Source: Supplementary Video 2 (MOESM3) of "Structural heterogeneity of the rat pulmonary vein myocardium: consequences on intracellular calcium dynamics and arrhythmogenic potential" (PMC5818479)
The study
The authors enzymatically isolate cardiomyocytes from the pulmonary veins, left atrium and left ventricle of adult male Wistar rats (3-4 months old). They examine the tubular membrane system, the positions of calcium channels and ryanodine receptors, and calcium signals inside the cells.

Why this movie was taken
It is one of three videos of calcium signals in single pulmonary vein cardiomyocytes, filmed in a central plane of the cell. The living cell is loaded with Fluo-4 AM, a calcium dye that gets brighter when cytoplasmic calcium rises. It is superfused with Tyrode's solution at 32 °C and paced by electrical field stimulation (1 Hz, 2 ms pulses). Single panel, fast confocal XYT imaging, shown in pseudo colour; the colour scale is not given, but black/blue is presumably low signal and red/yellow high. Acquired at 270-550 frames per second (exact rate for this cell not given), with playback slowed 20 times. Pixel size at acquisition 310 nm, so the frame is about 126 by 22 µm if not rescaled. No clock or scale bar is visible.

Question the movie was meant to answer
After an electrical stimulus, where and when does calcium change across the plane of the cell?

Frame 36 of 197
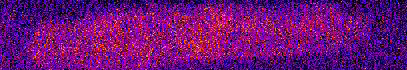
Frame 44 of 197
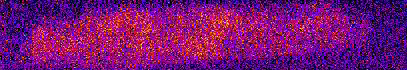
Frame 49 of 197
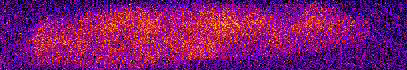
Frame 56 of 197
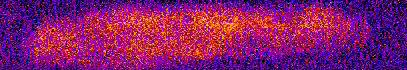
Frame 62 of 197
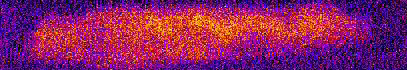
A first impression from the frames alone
Calcium release starts at a patchwork of margin and interior sites, with silent gaps between them. Seen: Fluo-4 rises first at several separate places, some at a margin and one inside the cell. The gaps between them stay dim for many frames and then fill. The cell neither rises all at once nor shows a closed ring moving inward. Established: in heart muscle, fast local release needs L-type channels facing ryanodine receptors, at the surface or at tubules. Inference: interior early sites suggest an irregular set of tubules, perhaps an axial or central one, giving a transverse profile with peaks at an edge and in the interior rather than a flat or edge-only profile. The mixture within a single cell is the notable point, because it implies neighbouring stretches only a few micrometres apart are coupled differently.

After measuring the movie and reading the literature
Calcium release starts at scattered sites
In one pulmonary vein heart cell, filmed for one beat, calcium rises early at several separate places, some at the edge and two inside, and later in between; the authors already plotted this pattern in their Figure 5B.

This is one cell and one beat. The tests that would settle the cause, a tubule stain of this cell, repeated beats and other focal depths, cannot be run on these files, so the mechanism is untested here.

What is seen is clear. After the pulse, calcium does not rise everywhere at once. I converted the colours to an approximate brightness and mapped when each point reached half of its own rise. Half-rise times run from frame 37 to 67 (5th to 95th percentile), with an SD of 8.4 frames against 2.1 in a noise-matched movie with a single time course. Taking only points that are early in both odd and even frames leaves six clusters: four reach the cell edge and two are isolated inside, with median depths of 4 to 5 um. The first reader's mixture of margin and interior sites therefore holds. The gaps, however, are delayed and not silent: in held-out frames the latest 15% of the cell had risen 15% of the way by frames 37-42, against 53% for the earliest 15%.

Some measurements weaken the picture. Random pairs of points 8 to 13 um apart differ by a median of only 8 frames, less than the pairs I picked by hand. A spread above noise and separate early clusters also occur in the authors' U-type cell. What separates the two cells is depth: 58-66% of the early pixels here lie at least 3 um inside, against 0-1% there. Some columns of this cell look edge-first. The pattern appears in 1 of 3 movies; the other two were chosen as contrasts.

The best explanation is irregular tubules that place calcium channels near release channels only in some spots. The authors show this link in other cells. For this cell it is inferred, and strictly only the two interior clusters call for it; surface membrane out of the plane could also produce them. One late spot might be a nucleus, but its decay was not slow.

The finding is already in the source paper. Figure 5B maps delay in a cell with this outline and, by eye, the same early and late zones. The text reports early rise at several places including the centre, with delay growing with distance, and the discussion notes mixed shapes in a single cell. Work on atrial axial tubules and a model of W-shaped transients describe the same kind of mechanism. Beyond counts, nothing new is left, and interest is low.

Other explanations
1. Surface membrane out of the plane, or a fold, causing the 2 interior clusters. For: no z-stack; nearest edge only 1.6-2.6 um away in the plane; uneven outline. Against: plane stated as central; the U cell shows almost no early interior pixels. About 18%. 
2. Plain surface release for the 4 edge-reaching clusters, with a patchy margin. For: they touch the edge. Against: does not explain the 2 isolated clusters. Likely a true part of the picture, about 60% for those 4; not sufficient alone. 
3. A nucleus explaining the late spot (100,50). For: bright at rest, small rise, peak at f98; nuclear transients lag (PMC6373492). Against: its fall is not slower than its neighbours'. About 30% for that spot, under 5% for the whole pattern. 
4. Sparks or a spontaneous wave. For: one beat only. Against: the authors show it as a stimulated response. About 4%. 
5. Noise, colour scale or motion. Against: null movie, odd/even replication, red channel, edge tracking. About 1% for the whole pattern.

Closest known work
Nearest: PMC5818479 (opened; source): same cell, same pattern, same interpretation. Left as new: nothing biological; only counts (4 edge-reaching and 2 isolated clusters) and the delayed-not-silent correction. 
PMC6187065 (opened, passages): fast release at axial tubule junctions in mouse, rat and rabbit atrial cells; same mechanism class, but atrial cells and line scans. 
PMC6107030 (opened, passages): model in which axial tubules turn V-shaped into W-shaped line scans; simulation of a human atrial cell. 
PMC7164608 (opened, passages): model in which fewer tubules give U-shaped, desynchronised release. 
PMC9916916 (opened, passages): sheep pulmonary vein cells with fewer tubules and slower transients; 2D imaging at only 30 frames per second. 
PMC6373492 (opened, passages): delayed nuclear transients, for rival 3. 
PMC5096811: tried, not in the open collection.

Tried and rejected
My first version said the 'margin' wording was mostly wrong; the replicated-cluster test shows 4 of 6 early clusters reach the edge, so I withdrew that. Hand-picked lags are selected and no longer carry the claim. Absolute-threshold onset map not used, since it depends on local brightness. Rejected: resting brightness as cause of timing, purely edge-first release, noise alone, motion. Slow decay at (100,50) not found. No numerical match to Fig 5B, as only the picture was available. Times are in frames because this cell's rate is not given.

